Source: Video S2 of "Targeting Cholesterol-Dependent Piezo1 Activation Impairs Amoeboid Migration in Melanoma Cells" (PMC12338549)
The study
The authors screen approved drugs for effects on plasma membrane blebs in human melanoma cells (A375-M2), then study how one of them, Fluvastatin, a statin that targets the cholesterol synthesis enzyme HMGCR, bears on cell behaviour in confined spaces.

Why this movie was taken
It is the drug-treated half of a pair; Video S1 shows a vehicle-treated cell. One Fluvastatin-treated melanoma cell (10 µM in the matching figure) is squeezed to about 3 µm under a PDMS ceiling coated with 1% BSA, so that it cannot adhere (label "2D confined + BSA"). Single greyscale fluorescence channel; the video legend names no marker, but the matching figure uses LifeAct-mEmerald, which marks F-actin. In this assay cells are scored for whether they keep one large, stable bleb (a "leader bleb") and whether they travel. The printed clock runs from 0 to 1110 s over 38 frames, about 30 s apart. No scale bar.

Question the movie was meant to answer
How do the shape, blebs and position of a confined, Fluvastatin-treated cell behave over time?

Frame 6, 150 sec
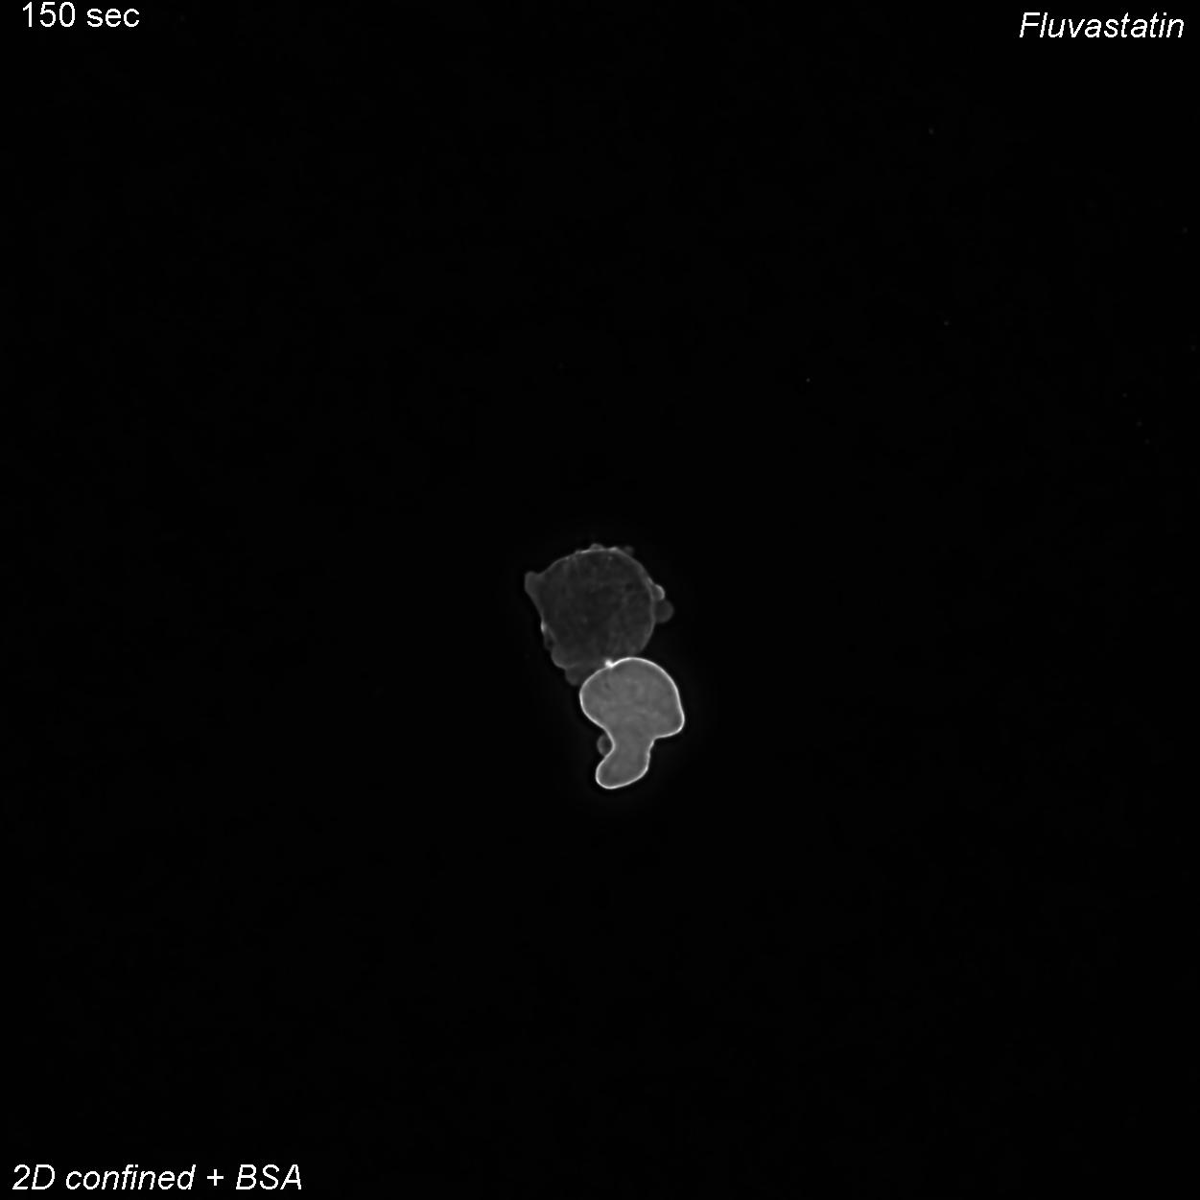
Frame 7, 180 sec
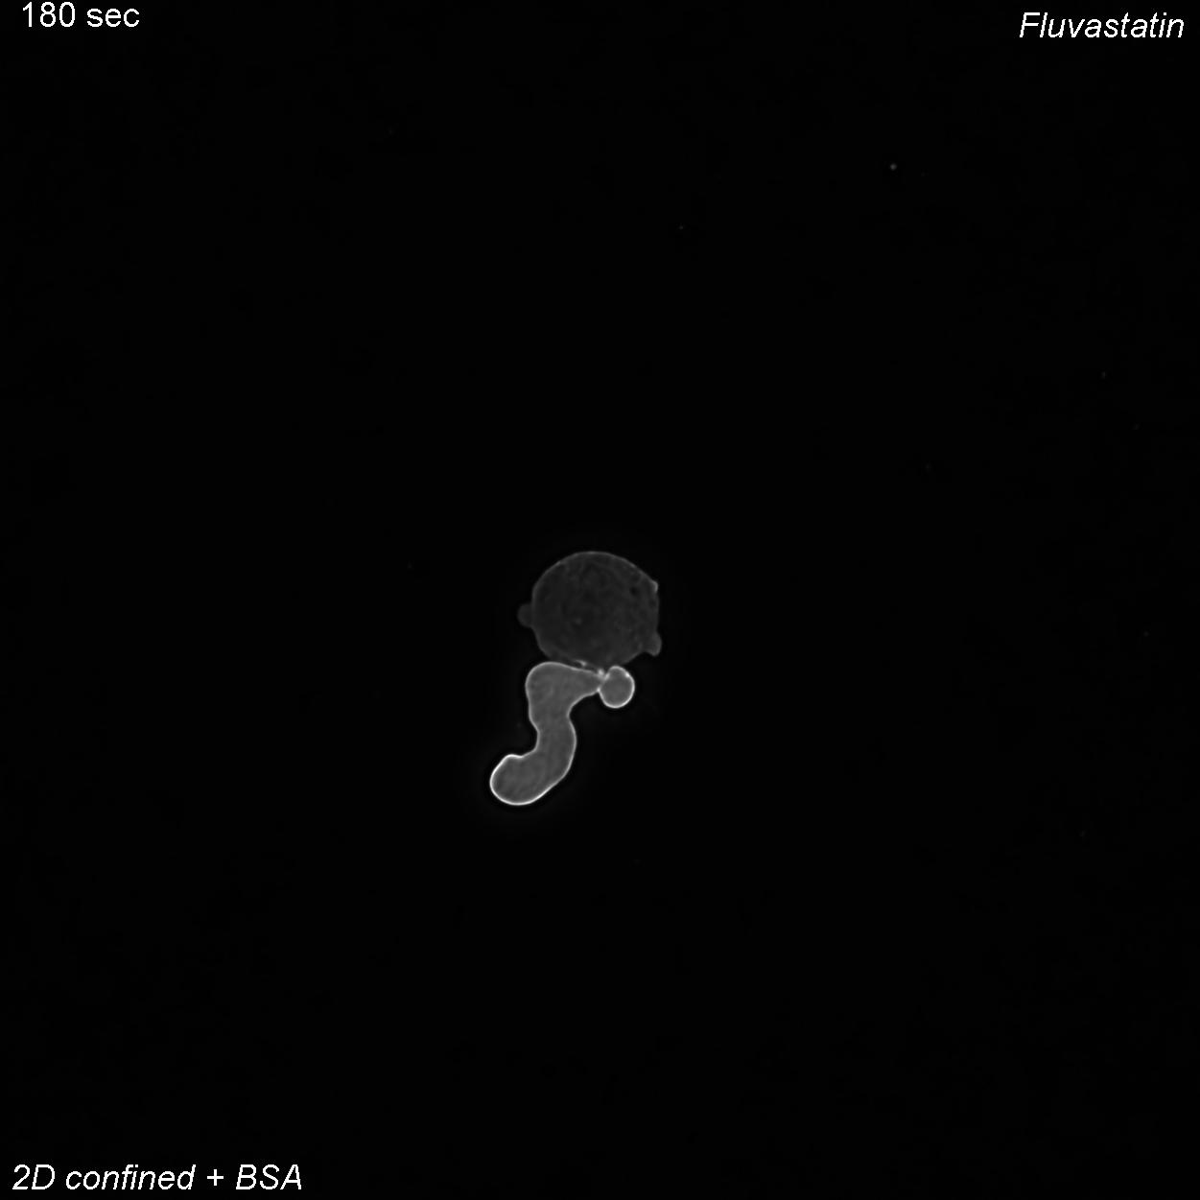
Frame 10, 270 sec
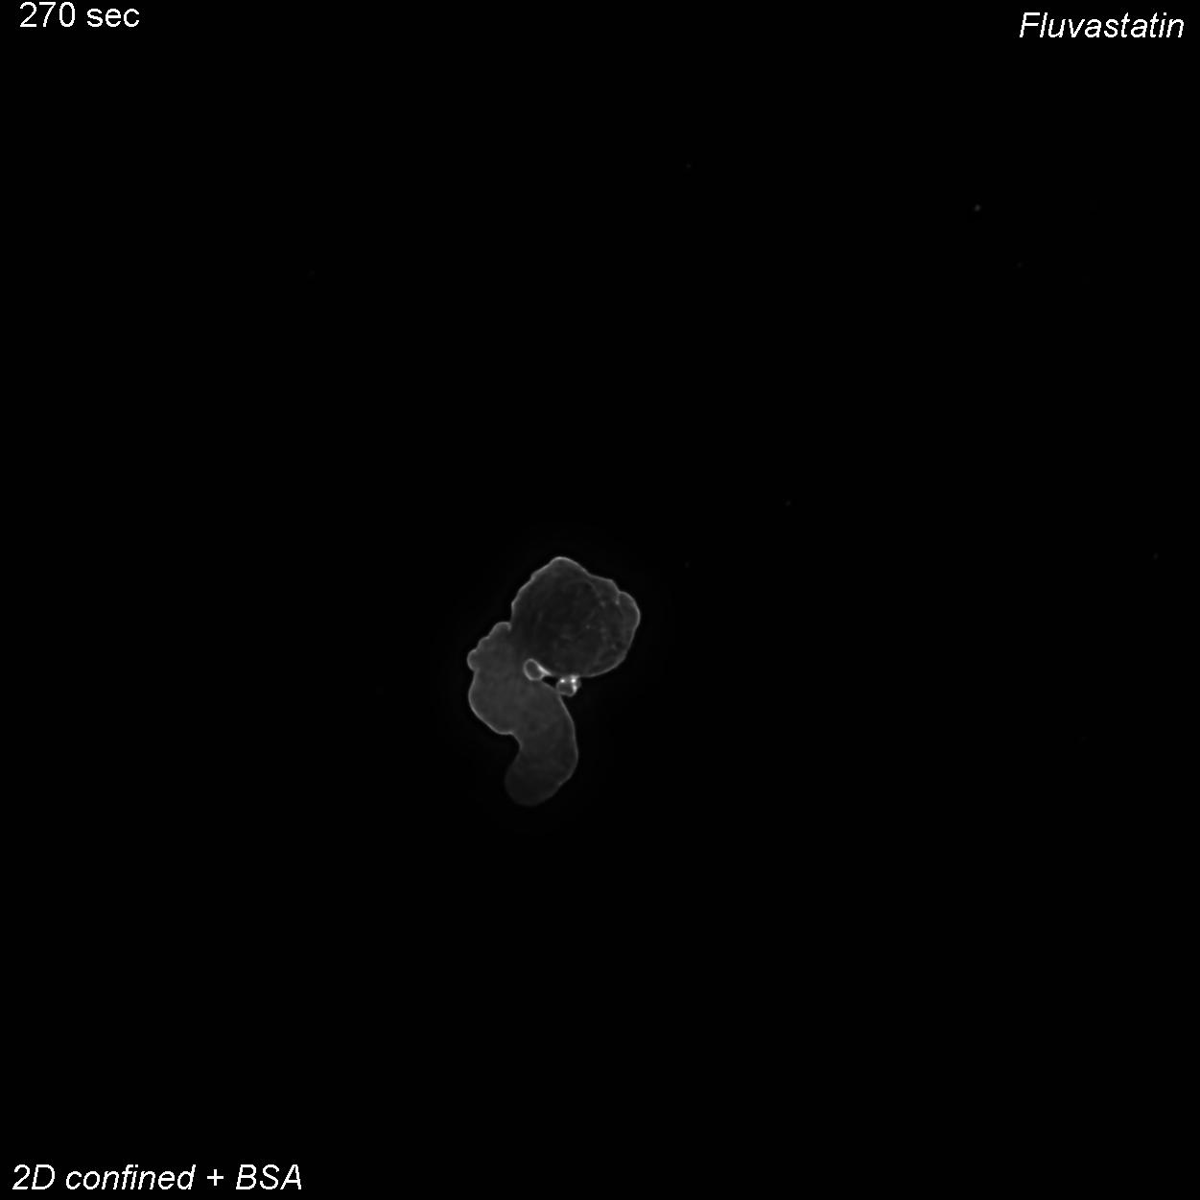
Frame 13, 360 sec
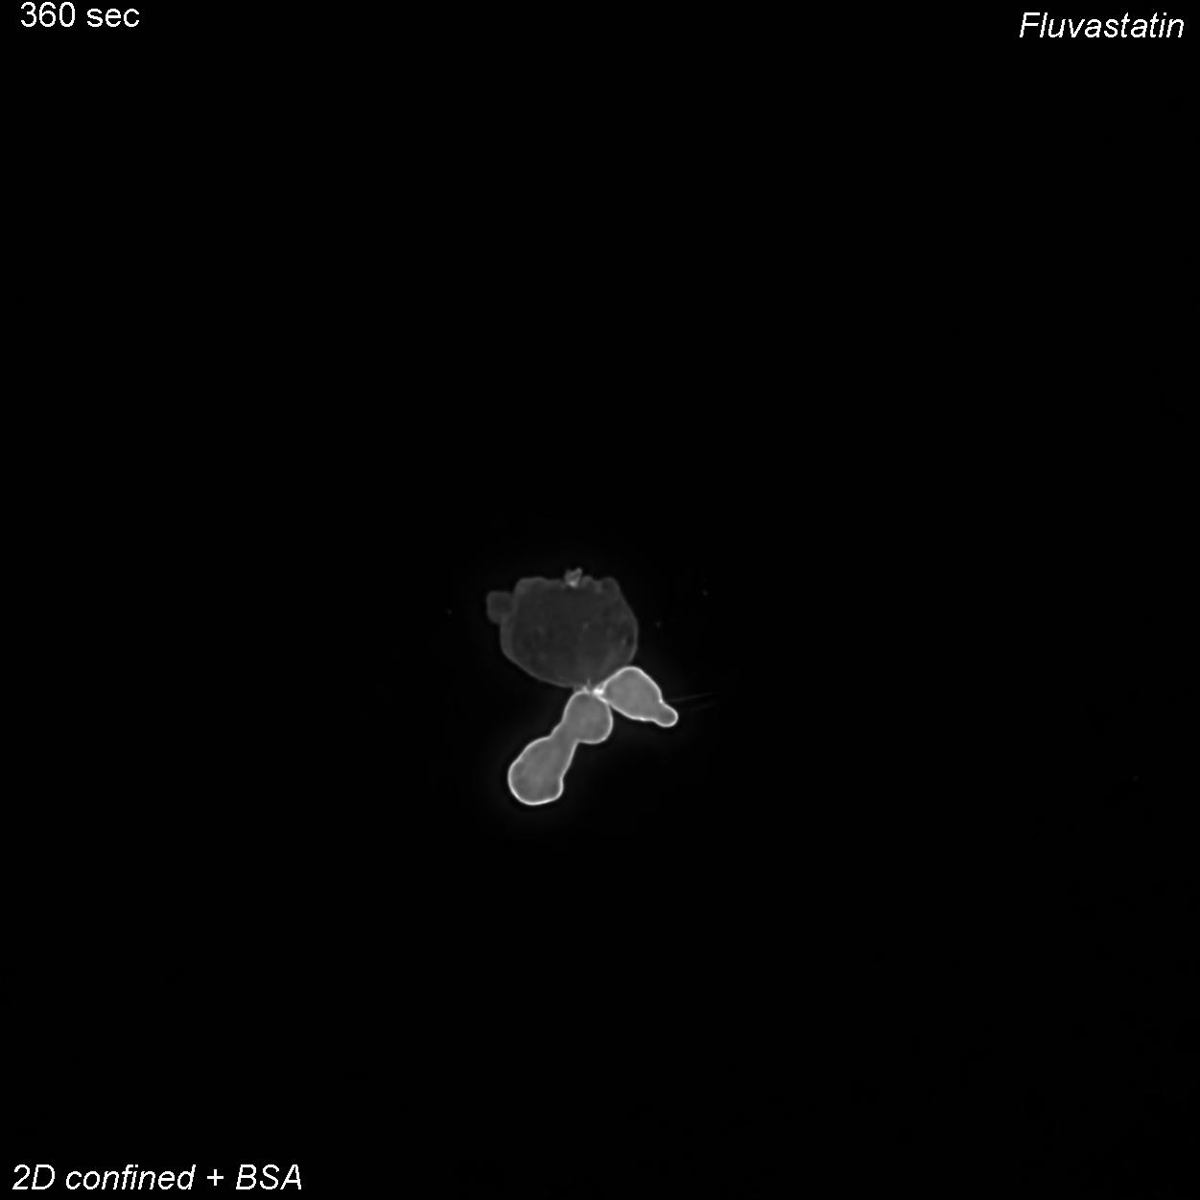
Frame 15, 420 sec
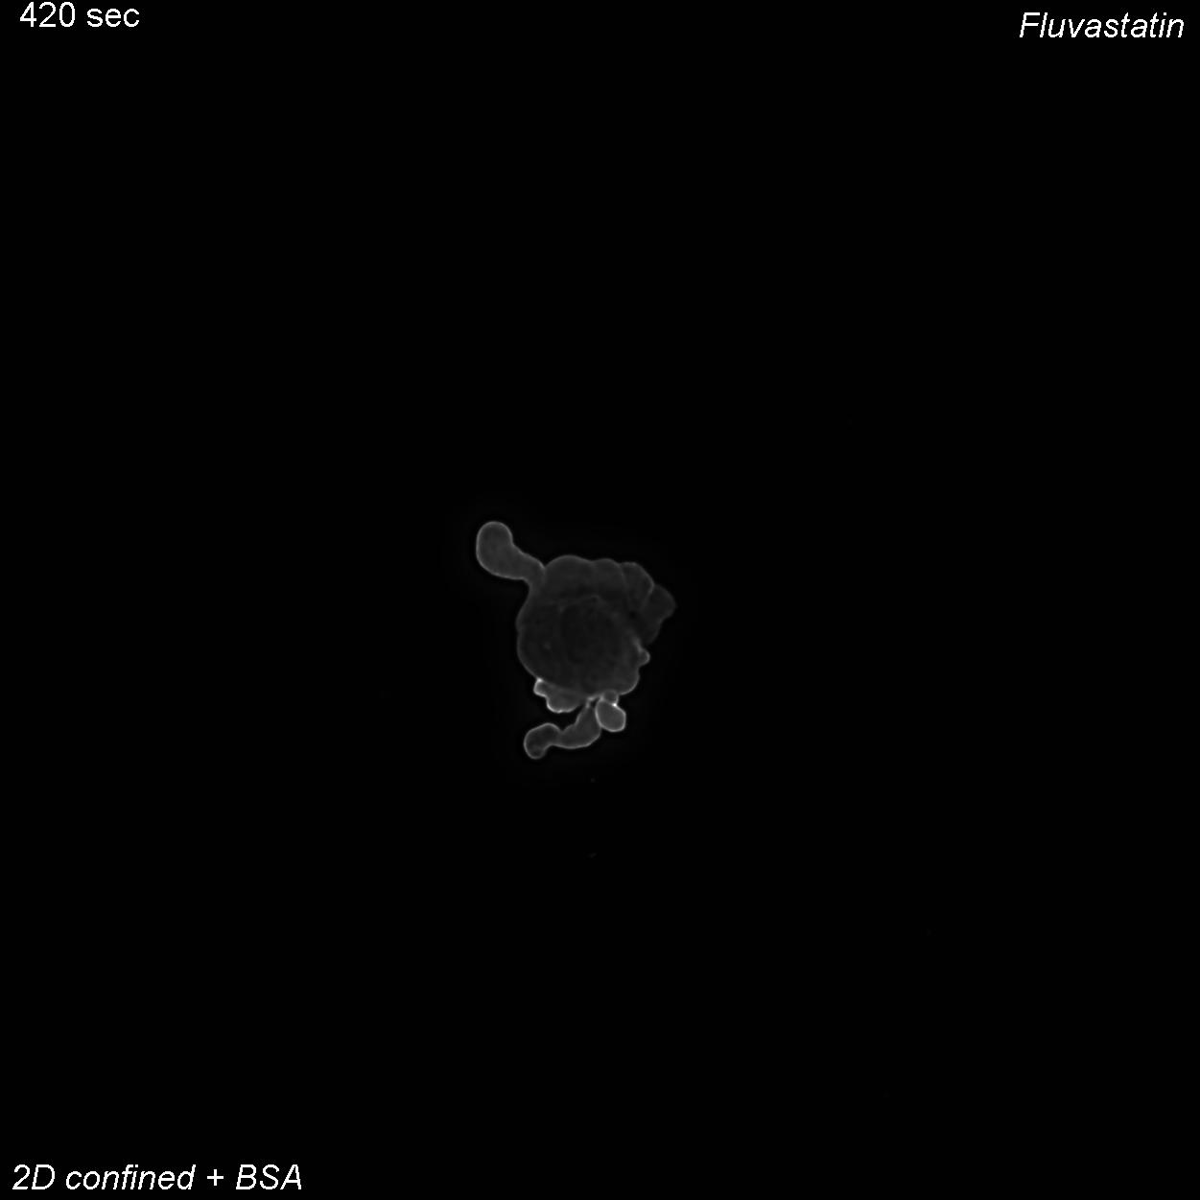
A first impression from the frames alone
A bleb that becomes compact and bright is often lost or remodelled soon afterwards. The cell repeatedly passes from a long, dimmer bleb to a smooth, bright oval or sphere with an even actin rim, then loses it. The sphere at 240 s is gone at 270 s, the one at 390 s is gone at 420 s, the bean at 780 s is a small remnant at 810 s, the pear at 840 s is replaced by thin arms at 870 s, and the oval at 1020 s is lost by 1080 s. This looks like a relaxation cycle: detachment, cortex repair, over-contraction, expulsion. Rounding could be a readable precursor of failure. A leader bleb may persist because it renews its front before its whole cortex matures. Exceptions are the oval at 510 s, which shrinks slowly until 570 s, and the oval at 720 s, which re-extends.

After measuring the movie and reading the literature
Compact bright blebs: no clear excess loss
In one drug-treated melanoma cell the main bleb repeatedly becomes compact and bright, but within 30 s it was lost in 4 of 13 such frames against 5 of 24 other frames, too small a difference to call it a warning sign.

The tests that would decide the first reader's mechanism, myosin imaging and fast sampling of many cells, cannot be made from these files. The one that can, loss after compact stages against other stages, shows no clear difference.

The main bleb of this single fluvastatin-treated cell alternates between a long, dimmer finger and a smooth oval or sphere. Frames seem to be scaled one by one, so I compared bleb with body within each frame. Compact blebs are brighter inside (2.96 against 2.23 times body) and their rims are more even (CV 0.10 against 0.19). Rim and interior brighten by the same factor, so thickness or concentration could explain it without extra cortex.

Within 30 s the bleb lost more than half its area in 4 of 13 compact frames and 5 of 24 others; within 60 s in 4 of 13 and 13 of 23. Further variants lean to more loss in compact frames at 30 s (5 of 16 against 4 of 21; 4 of 13 against 2 of 16), while other thresholds and a hand-picked set lean the other way (1 of 9 against 8 of 28). No loss-count comparison is significant. One 60 s area-ratio test favoured compact blebs (p=0.04), but it vanished with cleaner masks or a looser cutoff. The 30 s risk difference is +0.10 (-0.18 to +0.41), so a modest excess remains possible.

Of the reader's five examples, none meets the half-area criterion at 30 s and two do at 60 s. That score misses changes of form: by eye three of five (390, 780, 840 s) collapse or become arms, 240 s is ambiguous and 1020 s persists to 1050 s. Compact blebs at 150, 210, 510 and 720 s also persist one frame by eye.

The only other movie, one vehicle cell, keeps its bleb after 12 of 12 frames of high solidity, four of them clearly rounded. It never loses its bleb at all, so this shows only that rounding is not sufficient.

What is seen fits the known cycle of expansion, cortex repair and contraction; in A375 blebs actin arrives at about 5 s and myosin at about 30 s. The nearest paper already sorts A375-M2 blebs at 3 um into round transient, dynamic elongated and leader blebs, and ties persistence to polarity. The source paper states the retraction sequence and scores phenotypes, but none of its five figures or Fig. S1 measures single blebs. Over-contraction and expulsion are untested.

Verdict: the compact bright stage is real in this cell; its value as a precursor of loss is not shown.

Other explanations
1. Compact rounding does precede loss, about 20%. For: 14->15, 27->28 and 29->30 by eye; loss fraction numerically higher at 30 s in all eight variants of a check. Against: all p>=0.36; 0/5 of the named frames reach half-area loss at 30 s and 2/5 at 60 s; other thresholds and the hand-picked set reverse the sign; the vehicle cell rounds without loss. Even if true, over-contraction is untested.
2. Compact blebs last longer, about 10%. For: 60 s area ratio p=0.04 in one setting, medians higher in all four of a check. Against: goes to p=0.26-0.69 with cleaner masks or a looser cutoff.
3. Brightness is only display scaling: rejected, because the contrast survives body normalisation. Deconvolution and bleb thickness still prevent reading it as F-actin amount.
4. A fluvastatin-specific fragility of rounded blebs: untestable with one cell per condition. The paper reports unchanged pRLC and ROCK response after drug, which gives no support to a global rise in contractility.

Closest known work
Nearest, opened (passages): PMC13364714. A375-M2 at 3 um: round transient blebs (<1 min), dynamic elongated (<25 min), leader (>25 min); disturbing front-rear polarity retracts the bleb. Same: round form goes with short life between classes, and polarity with persistence. Differs: does not, in what I read, ask whether one large bleb's rounding predicts its loss.
PMC4522647 (passages): actin about 5 s, myosin about 30 s at retraction in A375 blebs; leader blebs have less actin at the tip. Same cortex cycle, no rounding score.
PMC8253594 (passages): blebs retract after cortex reassembly; ADF/cofilin needed.
PMC4632591 (passages): modelled cycle, expansion 10-30 s, retraction 1-2 min.
PMC4328143 (search opening only): contractility fluctuations trigger stable-bleb state.
Left as new: only the within-bleb prediction, which this movie does not support.

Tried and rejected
First segmentation merged bleb with body rind; second filled the body at frames 36-37, so its correlations are not used. Masked overlap counts swinging as loss. Sector occupancy (keep p=0.25, losses <0.5 6/16 against 4/21, p=0.27, again leaning to more loss in compact frames) measures occupancy, not identity: it registers visible switches (22->23 0.03) and persistence (23->24 1.03) but misses remodelling in place (29->30 1.34). Successor area was tested at two lags, four thresholds, two solidity cutoffs, with and without brightness, with and without doubtful masks, and on a hand-picked set. Remaining weakness: bleb merged with hood or arm, and switching of the largest piece (frames 3, 10, 13, 14, 16, 19-21, 38). Axis ratio against angular change (rho 0.41, p=0.012) goes in the direction of rounder blebs moving or being replaced more; one of eight tests, and squat blebs give noisier angles, so not taken as evidence but not dismissed. The 60 s advantage for compact blebs was dropped after a check. Saturation 0-2 pixels per frame; no repeated frames.

